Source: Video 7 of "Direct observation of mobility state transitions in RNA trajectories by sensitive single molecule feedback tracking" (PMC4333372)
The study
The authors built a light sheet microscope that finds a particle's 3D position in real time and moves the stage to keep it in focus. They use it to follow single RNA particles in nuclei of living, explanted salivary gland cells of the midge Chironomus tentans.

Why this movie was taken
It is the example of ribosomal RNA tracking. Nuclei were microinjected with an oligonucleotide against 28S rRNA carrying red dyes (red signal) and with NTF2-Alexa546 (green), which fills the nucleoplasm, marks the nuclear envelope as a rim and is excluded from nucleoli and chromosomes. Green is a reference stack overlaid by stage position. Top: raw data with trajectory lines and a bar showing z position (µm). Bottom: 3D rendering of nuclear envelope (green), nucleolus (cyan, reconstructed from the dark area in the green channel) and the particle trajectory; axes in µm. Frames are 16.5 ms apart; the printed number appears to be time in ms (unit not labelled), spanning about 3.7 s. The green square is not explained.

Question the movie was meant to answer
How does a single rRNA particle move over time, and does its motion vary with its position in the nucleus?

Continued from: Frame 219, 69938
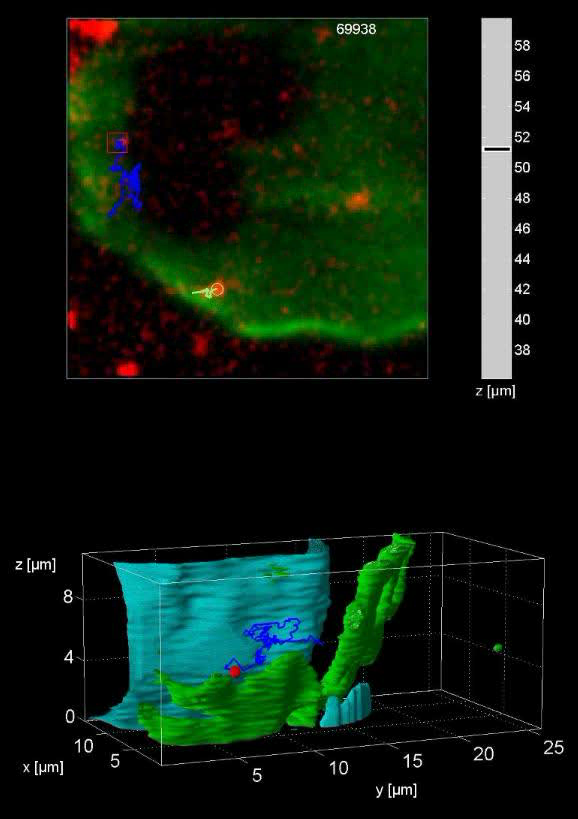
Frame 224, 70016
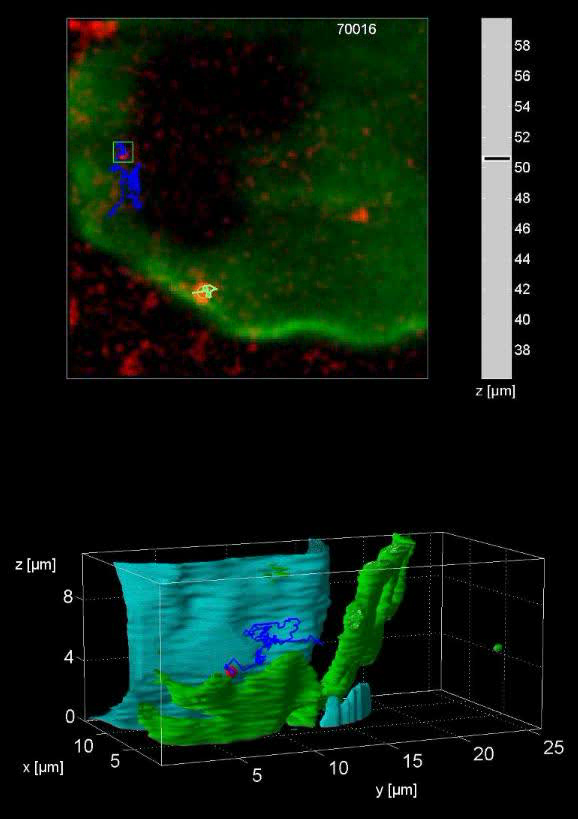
The tracked particle starts moving again, so the stall at this part of the nucleolar edge lasted only about 110 ms. Over the next 78 ms it travels about 0.9 µm back along the border, roughly what free diffusion at 2 µm²/s would give. Tracking resumes by 69953 and the signal follows the same path, so the feared loss was momentary, although the probe signal stays weak. In 3D the particle makes a short loop and returns to nearly the same height while the z readout falls by about 0.6 µm. The earlier pause therefore looks like a brief contact or chance, unlike the much longer and tighter holds at the border before it.

The candidate beside the envelope swings back toward the rim by almost a micrometre, retracing its path without crossing. This repeated return fits retention near pores or peripheral structures. The particle in open nucleoplasm barely moves at first, then shifts nearly a micrometre, which is still compatible with ordinary diffusion.

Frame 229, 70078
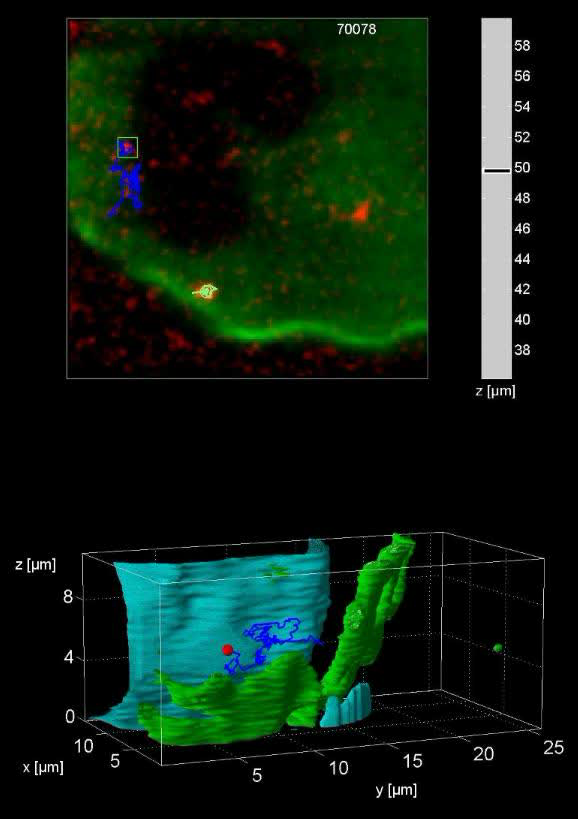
The tracked particle keeps moving, now mainly in depth along the nucleolar face but also sideways. Over about 62 ms it shifts laterally by nearly a micrometre, back along the border and toward the dark body, and climbs about 1.5 µm in 3D. The z readout falls by about 0.8 µm, which agrees in direction. About half of the rise comes in the first 15 ms. Free diffusion at a few µm²/s could produce this, so the particle is now unrestrained; it may be moving along a barrier or simply diffusing after release from a brief contact. The probe signal is clearer around 70063, making this position more credible, and there is no clear entry into the nucleolus.

The candidate beside the envelope moves back inward within its old loops, again without crossing. The particle in open nucleoplasm dims and recovers while staying within roughly a micrometre, ordinary for so short a time.

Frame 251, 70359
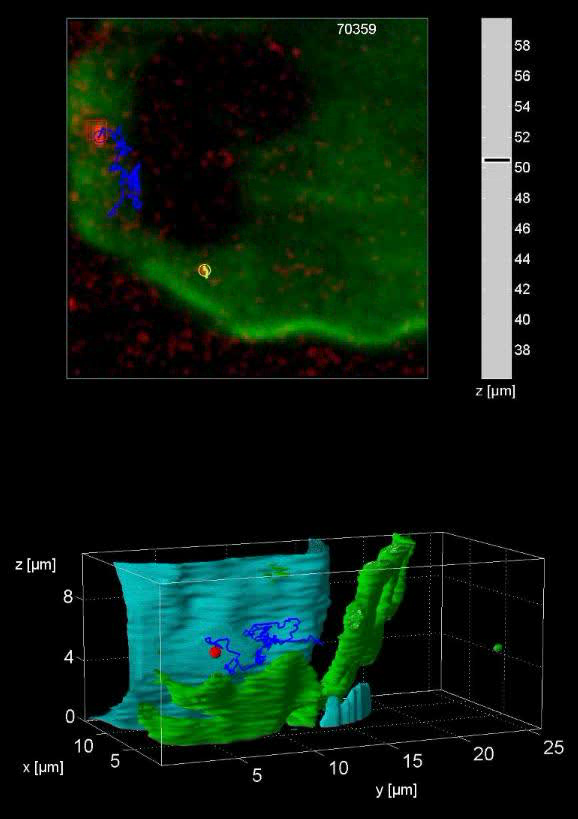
The tracked particle leaves the nucleolar border for open nucleoplasm and moves freely there. By about 70188 it has gone roughly 2 µm along the border and into nucleoplasm with over 80% of the full NTF2 signal, then it swings further outward to where NTF2 is near its full level, which it has not visited since tracking began. Its net lateral displacement is about 2.6 µm in 281 ms, more than the 1.5 µm typical at 2 µm²/s and closer to 4 µm²/s or more. Whatever restrained it at the border is absent here. It climbs slightly in 3D, then drops, matching the z readout's fall and final rise. The tracking window loses it at 70266 and 70359, with tracking restored between, but the signal is bright and the track continues.

The candidate beside the envelope leaves its loops and reaches the NTF2-rich rim by 70172, possibly contacting pores, which weakens the case for firm retention inside. Its track then ends; no crossing is visible, but export cannot be excluded. Signal just inside the rim at 70219, and the candidate there from 70313, may be the same particle returning or new arrivals. The bright particle in open nucleoplasm is gone by 70172, probably out of focus.

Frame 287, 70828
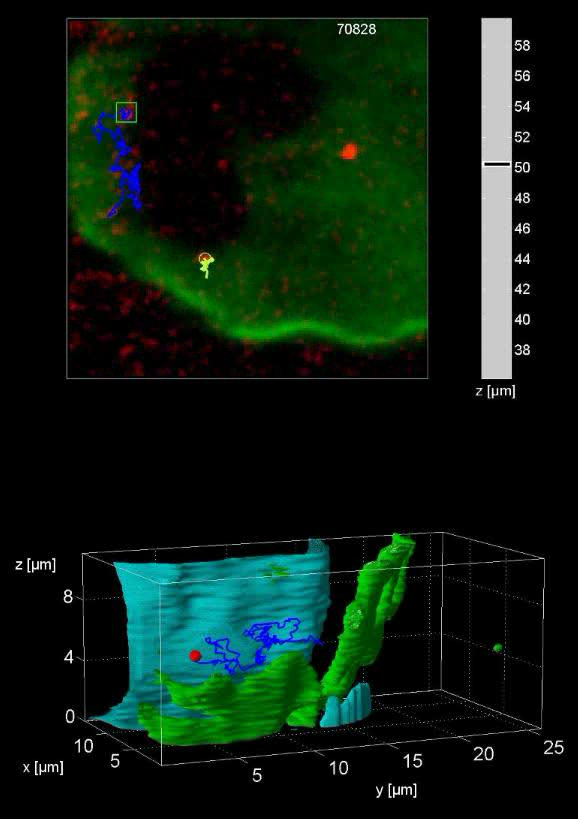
The tracked particle roams the open nucleoplasm and then returns to the nucleolar flank, so leaving the border was not a step toward export. Clear, bright signal at 70438 and 70516 supports the previously doubtful position. Until 70516 it ranges over about a micrometre, and up to 70656 its steps fit free diffusion at about 2.4 µm²/s, with no stall like those at the border. It drifts along the strip, then between 70625 and 70672 crosses over 1.5 µm to the dark body's edge.

The stage falls behind after this move: at 70750 the tracking window is greatly enlarged, probably a wider search, and tracking resumes by 70828. The track itself and its signal arrive at the border and stay near one site throughout, suggesting renewed contact or crowding, though the signal is weak in places. The 3D dip and recovery are small.

The candidate below the nucleolar tip remains within about a micrometre for 469 ms, favouring restraint. Another, near the envelope, jitters locally, then loses its marker without visible crossing. The bright particle in open nucleoplasm at 70828 has probably just entered focus.

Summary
In eukaryotes generally, 28S rRNA is made and packaged in the nucleolus, and pre-60S particles then diffuse to the pores. The probe presumably marks such particles; free oligonucleotide should diffuse too fast to form compact spots. The tracked particle starts in the nucleoplasm between nucleolus and envelope (67125) and runs about 3 µm to the nucleolar border within 0.14 s. It then mostly wanders along that border at about 1–3 µm²/s, with one run of nearly 2 µm by 67953. Twice it stops almost completely: within about 0.1 µm from 68500 to about 68860, and within about 0.2 µm from 69125 to 69406 (half a micrometre until 69672). Both sites lie in the blurred nucleolar rim, where NTF2 is about half its nucleoplasmic level. After a briefer pause (69828–69938) it moves again, makes an excursion into open nucleoplasm (about 70125–70656) and returns to the border by 70672. It neither clearly re-enters the nucleolus nor is exported. This fits undirected diffusion interrupted by reversible holds at the nucleolar rim. Around 68016–68172 the live tracking jumped to a neighbouring spot, but the drawn track and signal continue; it still may not be one molecule throughout.

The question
The movie answers partly. The motion clearly varies over time, between about 2 µm²/s or more and near arrest. Mobile values resemble the fastest fractions in other work: 2.0 µm²/s for mRNA particles in these nuclei (PMC2909143) and 1.7 µm²/s for pre-60S in HeLa (PMC8551241). In this track the motion also varies with position: both long stalls are at the nucleolar rim, whereas in open nucleoplasm it moved at about 2.4 µm²/s or more without stalling. The particle also moves fast along the same rim, so being there permits holding but does not enforce it. With two long stalls and one long excursion, this is a suggestion, not proof. The track never clearly samples the nucleolar interior or the envelope.

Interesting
The stalls occur at the nucleolar rim. Transient binding there could explain them; confidence is moderate, because the rim is blurred over about 3 µm and there is only one track. Many tracks, scored as 3D steps against distance from a simultaneously imaged nucleolar marker, and compared with a scrambled oligonucleotide and inert particles of similar size, would test it.

Other probe spots keep fixed places: one on the nucleolar border from the start to about 69030, and one inside the dark body around 67844 and again from 68594 to 68875 at the same site. They may be precursors held by nucleolar material, as pre-60S particles mostly are in HeLa nucleoli; confidence is moderate, since they flicker and could be bound off target. Inhibiting RNA polymerase I, or dispersing the nucleolus, should release or deplete them if they are rRNA.

Other probe signals lie on the NTF2 rim (68109–68172, 69266–69422, 69500, 70172) without visible export. They may be unsuccessful pore encounters or overlap in projection; in HeLa only about a third of pre-60S export attempts succeed. Confidence is low, and crossing out of focus remains possible. Faster imaging with a simultaneous pore marker, with and without blocking the export receptor CRM1, would distinguish these.

